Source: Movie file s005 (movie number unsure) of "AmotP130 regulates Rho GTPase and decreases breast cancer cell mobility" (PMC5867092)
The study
The authors lower AmotP130, an isoform of the protein angiomotin, in human MCF7 breast cancer cells with a lentiviral shRNA (MCF7-sh), or overexpress it in human MDA-MB-231 breast cancer cells (MM231 OE), and compare cell shape, actin, adhesion and movement with the parent lines.

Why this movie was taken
It is one of four live recordings, apparently one per cell line (MCF7, MCF7-sh, MM231, MM231 OE). The file has no label saying which line it shows; file order suggests MCF7-sh or MM231, but this is unsure. Cells were seeded sparsely in dishes and filmed on a Leica microscope at 20x. The image is a single greyscale transmitted-light panel with no fluorescent marker. Frames are 15 min apart; the printed clock runs from 0 to about 7 h 15 min, although the paper describes 24 h recordings. Scale bar 50 µm.

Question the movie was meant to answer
Do these cells form pseudopodia, where and when, and how does each cell move over time?

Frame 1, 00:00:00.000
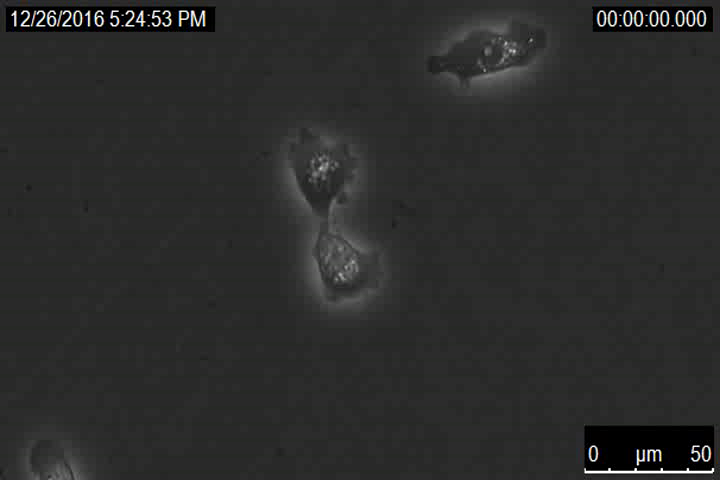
These are human breast cancer cells, plated so sparsely that each has few neighbours and its movement depends largely on its own cytoskeleton. Such a cell typically crawls by polymerising actin, usually under Rac and Arp2/3 control, to push out a thin pseudopodium. It anchors that front through integrin adhesions, then contracts actomyosin to pull its rear along. AmotP130 binds F-actin and, in other work, links it to junction proteins and to Hippo/YAP signalling, so changing its level could alter protrusion, adhesion and cell shape. The movie asks where pseudopodia form and whether they carry the cell anywhere; which line this is remains uncertain.

The cells are already attached and polarised. The central two taper toward each other and are joined by a narrow strand, while their broader, thin, irregular margins lie on the outward sides, as expected if each is spreading away from its partner. They may be daughters still joined by a late cytokinetic bridge, or neighbours touching by their tails; one frame cannot decide. A third cell is elongated to about 45 µm, with blunt ends and a short side projection, and a fourth is only partly in view. Phase-bright granules cluster in the cell bodies, probably vesicles or lipid droplets, leaving the margins organelle-poor. Movement cannot be judged yet.

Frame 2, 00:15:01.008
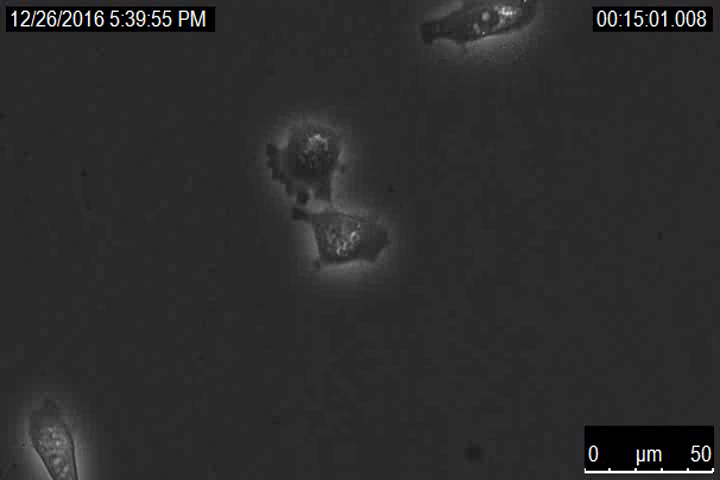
The two central cells have reorganised their shared contact and are protruding in new directions, but hardly any cell has travelled. The apparent drift is mostly a field shift, since debris and every cell move together. The narrow strand is gone: the lower cell's tapered end has flattened and the upper cell's tail is broader, with at most a close contact remaining. Loss of adhesion between the tails, or cutting of a late cytokinetic bridge, could explain this; the 15 min gap hides which.

The upper cell has put out irregular lobes several µm to one side, while its granule-filled body sits only about 3 µm closer to its partner. The lower cell extends a blunt pseudopodium beside the old contact and a broader, angular margin on the far side. Competing fronts, probably from local actin assembly, would cancel rather than carry the cell. These lobes weaken my earlier idea that the pair is simply spreading apart. The elongated cell has largely withdrawn its side projection without advancing.

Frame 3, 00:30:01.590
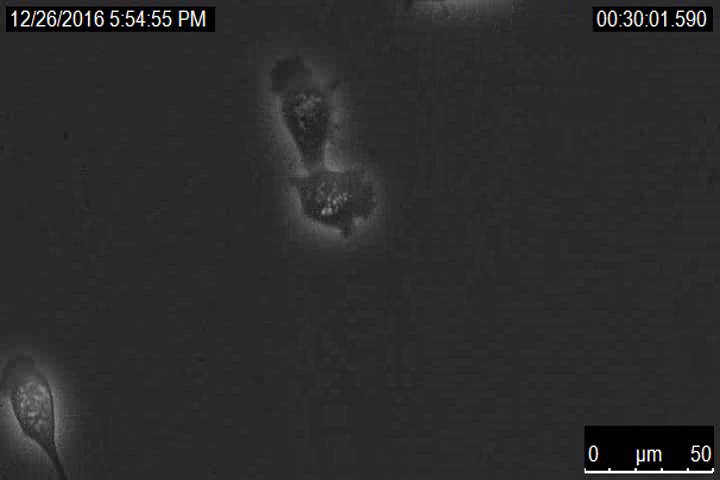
The upper central cell has replaced its competing side lobes with one dominant front, so it is now polarised, though not yet travelling. Its side lobes are mostly withdrawn, and a broad, thin pseudopodium reaches roughly 10 µm beyond the body on the side away from its partner. The opposite end has narrowed to a tail that still meets the lower cell. Local Rac-driven actin assembly with contraction at the sides and rear probably underlies this switch. Contact with the partner may bias the front outward, which partly revives the idea of spreading apart.

The lower cell has shortened its pseudopodium beside the contact to a point, while its far margin has become a rounded, ragged lamella with a new projection. Relative to debris, both granule-filled bodies moved only a few µm, so protrusion is outpacing translocation.

The fourth cell, now better in view, has a swollen body, a frontal lobe extending sideways and a long thin tail; the field shift exposed that tail, so its age is unknown.

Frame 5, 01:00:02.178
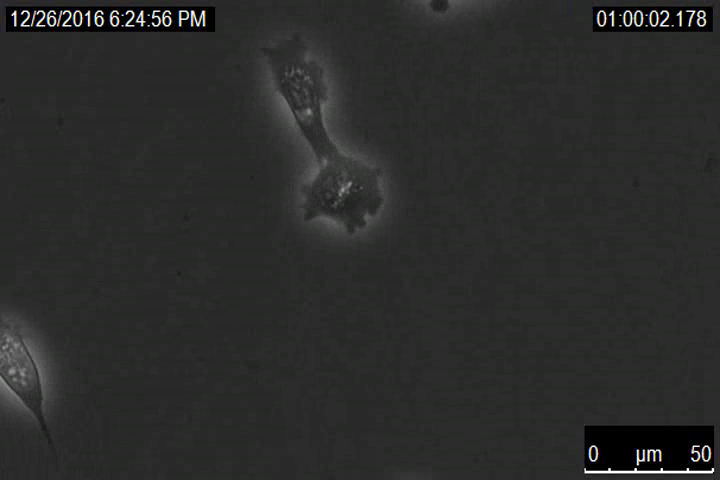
The central pair is now pulling apart while still attached: their granule-filled bodies are about 6 µm farther apart, mostly within the last 15 min. The lower cell makes most of this gap, its body shifting about 8 µm sideways, whereas the upper cell's body advances only 2-3 µm and lengthens. The upper cell took an indirect route. The front I called dominant proved short-lived: it collapsed by 00:45 as rounded lobes appeared at the side near the tail. These have gone too, replaced by a new angular pseudopodium at the end away from its partner. Its tail has stretched into a narrow stalk still meeting the lower cell, so both cells probably strain on an attachment that cannot yet let go, held by cell or substrate adhesion, or by a persisting bridge.

The lower cell has spread into a rounder shape with ragged projections on several sides. Competing actin-driven fronts would be expected to hold it in place, yet it moved further than its more elongated partner.

The fourth cell travels most clearly, moving roughly 10 µm relative to debris in the direction opposite its thin tail. Its front is partly out of view.

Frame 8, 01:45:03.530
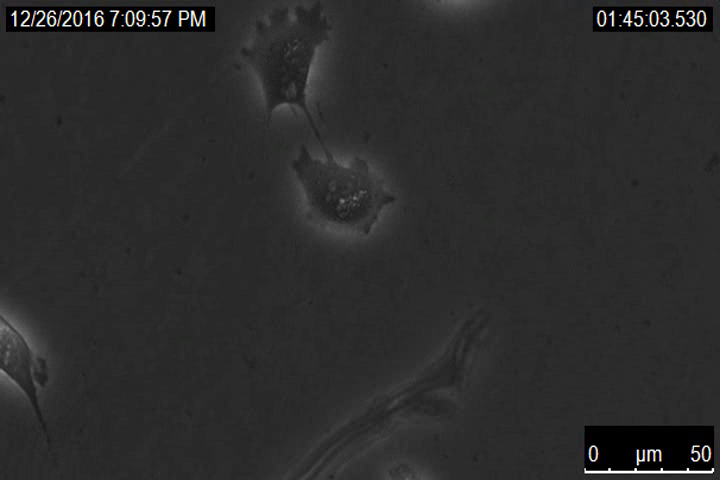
The upper central cell has become a front-rear polarised migrating cell, drawing the tail that joins it to its partner into a thread. Its granule-filled body advanced about 9 µm and the pair is now about 15 µm farther apart. A ragged lobe at its rear side spread by 01:15 but has withdrawn to a corner with a fine retraction fibre, while the far end opened into a scalloped fan about 30 µm wide. Actin assembly probably drives the fan, and actomyosin contraction the concave rear. The thread thinned progressively and is straight, suggesting tension on a persistent attachment; its origin from a broad tail makes a late cytokinetic bridge less likely.

The lower cell has lost its lobed far margin and now protrudes sideways and toward its partner, yet its body shifted about 6 µm away. Its protrusions therefore do not predict its displacement.

The fourth cell has nearly stalled: transient lobes formed along its tail, then beside the tail base, while the tail tip stayed put.

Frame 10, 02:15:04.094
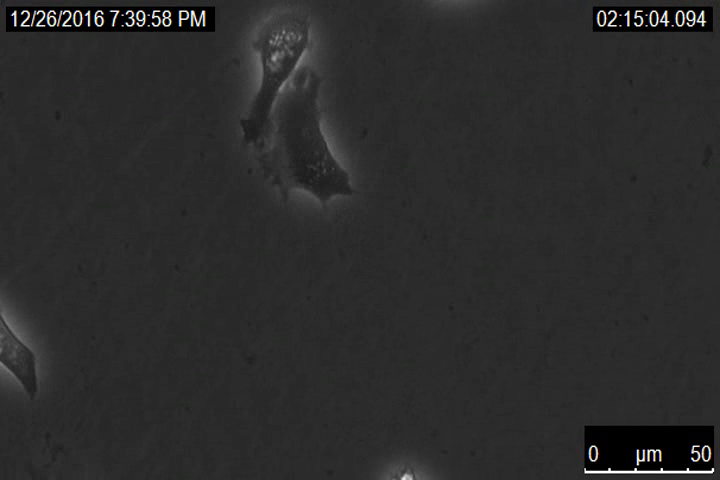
The central pair has stopped pulling apart: the cells now lie side by side, so I was wrong to treat the upper cell's front-rear axis as established. By 02:00 its scalloped fan had collapsed, its body had jumped another 9 µm or so away from its partner, and the taut thread was reduced at most to a faint, broken fibre. That jump is what recoil would look like once a stretched tail lets go. The body became compact and bright, as a thicker cell does in this optics, and a lobe formed at the former rear. The lobe then became a stalk with an angular foot as the body slid back about 5 µm. Loss of tension when the thread let go could trigger such a switch, but the moment of release was not captured.

The lower cell first pushed a broad pseudopodium roughly 15 µm to the lobe, while its granules barely shifted. The body then followed by about 12 µm as the front turned along the upper cell's flank, flattening and leaving a concave, spiked rear. Here protrusion did predict displacement, probably through front adhesion followed by actomyosin contraction.

The fourth cell's tail thickened, then withdrew about 20 µm, releasing its long-held tip and leaving fragments on the substrate.

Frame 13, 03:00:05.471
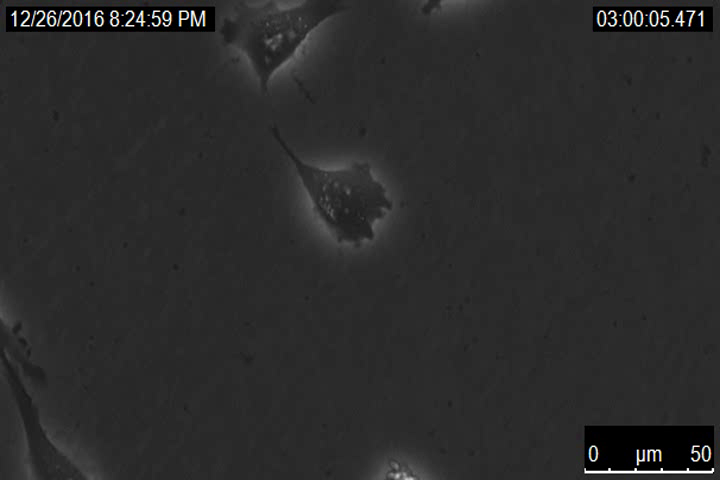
The lower central cell has reversed and crawled away from its partner, its former rear becoming the front. The spiked rear margin first pushed out about 14 µm as a narrow stalk with a splayed foot while the granules stayed put. The foot then widened into a ragged lamella, and a competing side lobe appeared and withdrew. Only in the last 15 min did the granule-filled body surge roughly 18 µm, probably as actomyosin contraction pulled in the old front, now a thin tail. A dark, broken strand left on the substrate lies near the faint fibre seen at 02:00, so it is probably a detached retraction fibre from either cell.

The upper cell broadened at its far end and shortened its stalk, opening a gap of about 15 µm. Repolarisation away from contact resembles contact inhibition of locomotion known from other cells, but these cells have also switched fronts repeatedly, so spontaneous reversal remains possible.

The fourth cell has probably met a fifth. At 02:30 its thick body was still present, with a thin process regrown toward its old tail site, while the ragged lamella and bright rim of another thick body entered from the opposite side and met that process. By 02:45 the fourth cell's body had left view. Two overlapping processes now lie side by side, one bearing a ragged side lamella.

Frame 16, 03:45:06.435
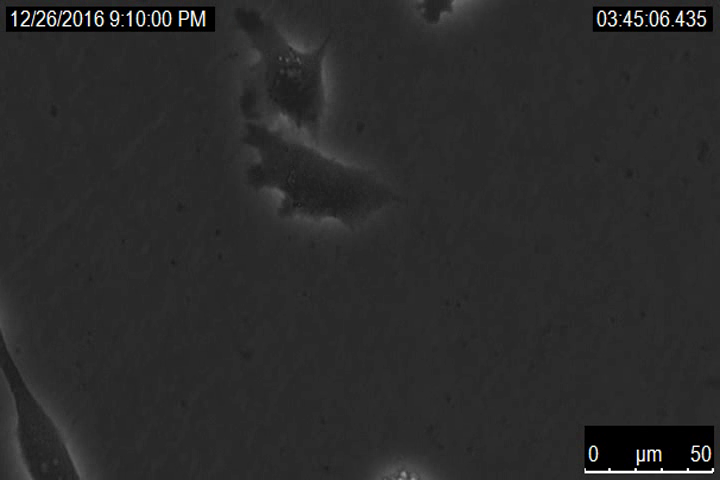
The central pair has reversed again and closed its gap from both sides, which weakens my contact-inhibition reading: having separated, both cells protruded back toward each other. By 03:15 the upper cell's narrow stalk had become two lobes and its body had moved several µm closer. Meanwhile, the lower cell's thin tail thickened and forked at its tip while its granules stayed put.

That tail was evidently a usable future front. By 03:30 its foot had become a ragged lamella, and by 03:45 a broad, scalloped front beside the upper cell. The body followed, shifting roughly 10-15 µm, while the former front narrowed to a spiked point. Renewed actin assembly with contraction at the opposite end probably drives this. Its granules are now faint while the upper cell's remain clear, so it has probably flattened. The upper cell has meanwhile grown lobes to one side and rearward, leaving its next direction unsettled.

The probable fifth cell's granule-bearing body is now in view, with a process reaching along the path where the fourth cell withdrew. At 03:15 a lamella from the fourth cell's side still seemed to overlap that process. The process then looked single, thick at 03:30 and thinner at 03:45, so which cell supplied it is uncertain.

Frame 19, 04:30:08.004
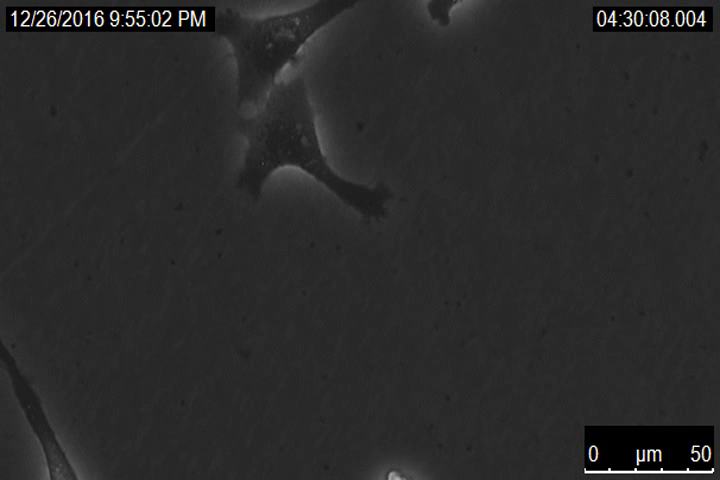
The lower central cell has followed the retreating upper cell while keeping its own rear as a second front. By 04:15 the upper cell's granules had shifted about 16 µm away, and a long process had grown outward, away from the contact. The lower cell spread a broad lamella after it. Its body lagged at first, then surged roughly 18 µm in 15 min, much as front adhesion followed by actomyosin contraction would produce.

The lower cell's spiked rear first shortened, then regrew into an approximately 40 µm stalk whose foot widened. By 04:30 a second leg had formed, leaving a smooth concave edge between the two, a shape typical of contractile tension between adhesions. Its granules slid back about 7 µm, as expected if these anchors now oppose the front. The pair remains closely apposed, again at odds with simple contact repulsion.

The probable fifth cell has drawn out: its body narrowed and shifted partly out of view, away from where the fourth cell left, while its process in the other direction stayed extended. It is stretched, not clearly migrating.

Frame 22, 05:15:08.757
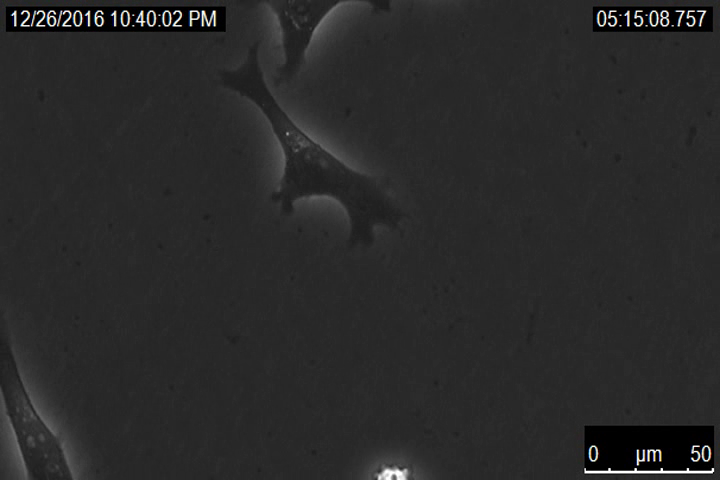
The lower central cell has resolved its two-front contest in favour of its rear, giving up the pursuit of its partner. By 04:45 the lamella toward the upper cell had collapsed to a narrow lobe and the second leg had withdrawn. The granules shifted about 10 µm toward the stalk and became clearer, so the body probably thickened as it contracted. The stalk's foot became a ragged fan that advanced about 15 µm overall. Loss of anchorage at the old front probably let contraction pull the cell over.

The body did not simply keep following. By 05:00 the cell had straightened between its fan and its tail, and the brightest granules lay about 10 µm back toward the tail, recovering only about 5 µm by 05:15. A side leg had also regrown with a concave edge between it and the fan, and the long, two-pronged tail was still attached, so rear anchorage is probably holding the body back.

The upper cell, partly out of view, lost its process toward the partner by 05:00, then sent one about 20 µm beside that tail by 05:15, so separation again did not bring lasting avoidance.

The probable fifth cell's body, with two round bright inclusions (vacuoles or perhaps nucleoli), has moved into view and shifted several µm toward its process, in the direction the fourth cell had taken.

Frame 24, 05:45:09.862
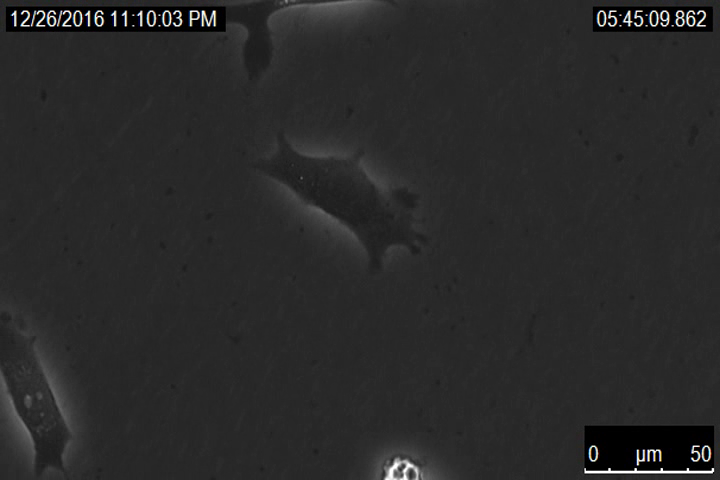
The lower central cell has freed its long rear and kept moving away from its partner, so the held-back body I noted at 05:15 did not become another reversal. By 05:30 its two-pronged tail had snapped back by some 30-35 µm, leaving a thin retraction fibre, and a bright granule had moved about 13 µm forward; it moved only about 5 µm more by 05:45. Rear detachment probably let stored actomyosin tension haul the body forward. The front gained about 10 µm and broke into small lobes, while fading granules suggest the cell then flattened.

The upper cell withdrew its process by 05:30, then sent a broad-footed one roughly 20 µm into the space its partner's tail had vacated. It may be probing, or using adhesive traces left there.

The probable fifth cell is now clearly migrating. Its two bright inclusions moved about 16 µm, mostly after 05:30, along the path the fourth cell took out of view, behind a broad front with rounded lobes. A narrowed, forked rear has come into view behind it. Body advance trailed protrusion here too.

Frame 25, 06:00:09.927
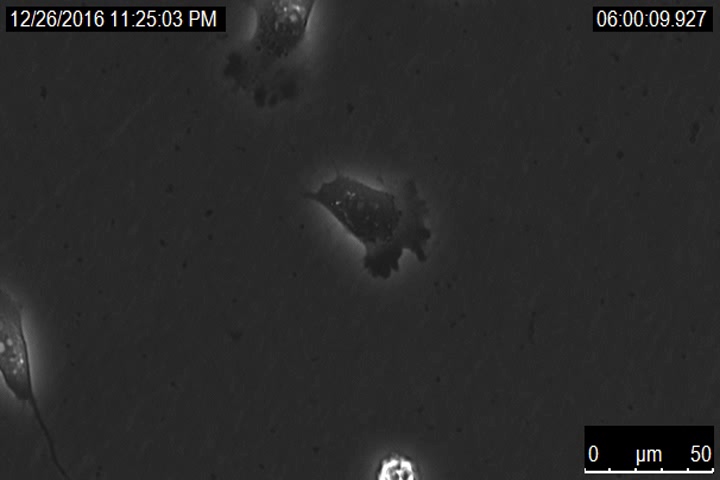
All three cells in view now bring their bodies forward, so pseudopodia already in place become productive movement. The lower central cell pulled its rear in by about 20-25 µm while its front edge gained little. Its separate frontal lobes have merged into a thin, scalloped lamella around a shorter, clearer granule-filled body. Front adhesions probably held while actomyosin contraction freed the two-horned rear, thickening the body and leaving a short tail tip.

The upper cell's process was more than a probe: its body has followed into view behind a ragged lamella that spread about 10 µm past the earlier foot. It is again heading after its departing partner, continuing to argue against lasting avoidance.

The probable fifth cell keeps its direction. Its bright inclusions moved a further 20 µm or so the same way, and its broad rear tapered into a thin tail at least 30 µm long, probably because the tip stayed anchored as the brighter, presumably thicker body pulled away.

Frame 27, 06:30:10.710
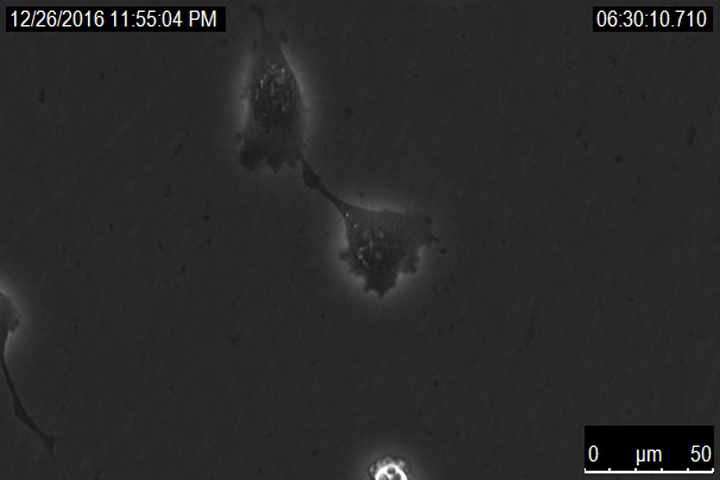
The upper central cell has turned its pursuit into the main movement of the pair, its body and ragged front both advancing about 23-25 µm toward its partner, faster before 06:15. Its rear tapered behind it, and the oblique tail seen at 06:15 was replaced by a shorter, thin one. Front and body moving together suggest that protrusion, contraction and rear release are well coordinated here.

The lower cell moved the same way, its granules shifting about 12-15 µm but its leading edge only about 6 µm, with the scalloped front swinging sideways. Its short tail became a beaded stalk about 25 µm long that now reaches the upper cell, almost entirely after 06:15. The tail may have regrown, met a process from the upper cell, or stretched; this join formed anew, so it is not a cytokinetic bridge. The smooth concave edge beside it suggests tension.

The probable fifth cell's body has all but left view in its direction of travel. A short hooked lobe formed beside the base of its tail and withdrew, and by 06:30 a rounded lobe bulged from the last visible edge of the body. The tail tip is now a small foot, with swellings along its length, so the rear is still partly anchored.

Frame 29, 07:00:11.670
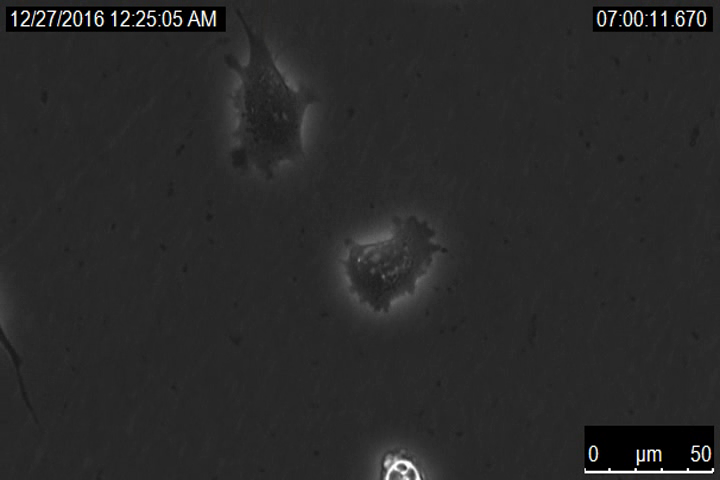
The central pair first pulled hard on its new join, then broke it, and each cell rounded off its own side. By 06:45 the upper cell's broad front had narrowed into a cone meeting its partner's stalk, with smooth concave edges on both cells suggesting tension. This supports the idea that the upper cell's process contributed to the join. The lower cell's granules were faint then, as if it had been stretched flat.

By 07:00 the stalk was gone. The lower cell had shortened its rear to a concave edge, shifted its granules about 5-7 µm away with its front advancing a similar distance, and become clearer, probably thicker as actomyosin contraction recoiled. A new scalloped lobe flanks that rear, so direction is not yet settled. The upper cell regained a blunt front, its body advancing further than its edge. Its tail, thick and footed at 06:45, thinned by 07:00 as projections appeared on both flanks.

The probable fifth cell's tail swelled to about 8 µm wide, as if cytoplasm flowed back into it, then thinned again as its tip withdrew about 10 µm, indicating partial rear release.

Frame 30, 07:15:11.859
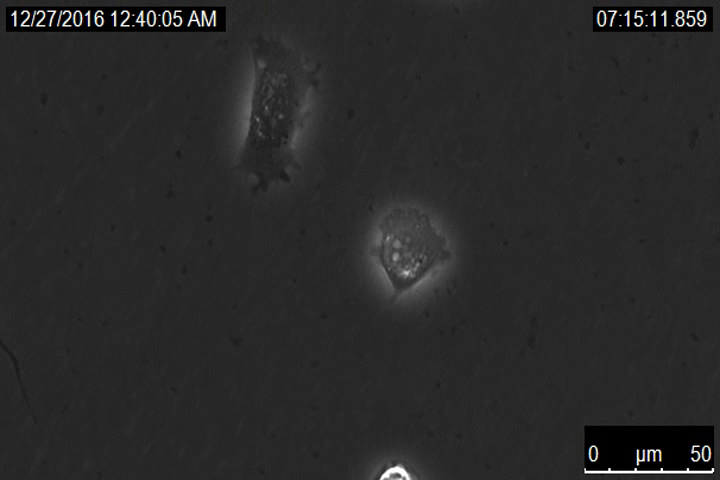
The lower central cell is repolarising again: the lobe beside its old rear has spread over the former concave edge as a broad, scalloped lamella. The old front has collapsed to a straight-edged point and one flank has drawn in by about 12 µm. The granules shifted roughly 10 µm, mostly sideways, so the cell has turned more than travelled. It is now compact and bright, with clear round inclusions, probably because actomyosin contraction thickened it after the join broke; partial loss of adhesion or the start of mitotic rounding could look similar. The new margin lies on its partner's side but not directly toward it. With only one 15 min step and no later frame, whether this becomes a true reversal is open.

The upper cell extended its ragged front about 6 µm while its granules hardly moved. Its long tail and side projections have given way to a blunt, ragged rear, so tail release brought little body advance.

The probable fifth cell's tail thinned further with its tip still anchored.

Across 7 h, these cells made pseudopodia readily on almost any side, including the rear, so frequent repolarisation limited persistent travel. Without an identified comparison line, this cannot be attributed to AmotP130.

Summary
These sparse breast cancer cells crawl by pushing out thin, organelle-poor pseudopodia, probably by actin assembly. The granule-filled body often catches up later, probably through front adhesion, actomyosin contraction and rear release. Many fronts collapsed within 15-45 min.

The central pair began joined by a strand and reorganised that contact by 00:15. The upper cell then polarised, drawing its tail into a thread (01:45); its body jumped further away as the thread gave way (02:00), then grew a process at its former rear and lay beside its partner (02:15). The lower cell crawled away (03:00), returned (03:45), followed its retreating partner (04:30), then switched to its other end (05:15). It freed a long tail by 05:30 and kept going. The upper cell pursued it (06:00-06:30); a new join formed and broke by 07:00, and the lower cell was repolarising at 07:15.

The fourth cell moved away from its tail, released it by 02:15, regrew a process there and left view by 02:45. A probable fifth cell met it at 02:30 and, mainly from 05:30 to 06:00, travelled about 35 µm along the path the fourth had taken, trailing a thin tail. A field shift took the third cell out of view by 00:30.

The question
The movie answers this partly. Pseudopodia clearly form throughout, at free margins, flanks, tails and sides facing a partner; 00:00, 01:45, 03:45 and 06:00 show lobed or scalloped fronts.

Movement is mostly stop-and-go with reversals, yet not futile: relative to debris, the lower cell ended roughly 50 µm from its 03:45 position. The upper cell went out and back before pursuing its partner. The fourth and fifth cells each showed directed movement, but both paths are incomplete and their identities rest on one brief overlap at the edge of view.

Field shifts, cells leaving view and 15 min gaps limit tracking. With the line unidentified and no labelled comparison, the movie cannot show what AmotP130 does.

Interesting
1. The rear often becomes the next front (upper cell 02:15; lower cell 03:00, 03:45, 05:15). Persistent tail adhesions may keep a reserve front ready. The pattern is clear, the mechanism a guess. Imaging Rac activity and paxillin every 30 s, with local Rac photoactivation, would test it.

2. The pair repeatedly re-approached (02:15, 03:45, 06:30), and the upper cell entered space its partner's tail had vacated (05:45). This suggests weak contact inhibition, attraction, or guidance by adhesive remnants; other epithelial cells do leave footprints that steer later movement [PMC8257581]. I am moderately sure of the behaviour, but it is one pair and chance is possible. Scoring many collisions against simulated random encounters, and replating cells on tracks left by removed cells, would separate these.

3. The lower cell alternated between flat with faint granules (03:45) and compact and bright (07:15), sometimes after a tail or join released. The upper cell likewise jumped and thickened as its thread gave way (02:00). Stored tension may drive body surges. I am fairly sure of the shape change, less of the cause. Traction-force and height imaging, with laser cutting of tails or myosin inhibition, would test it.

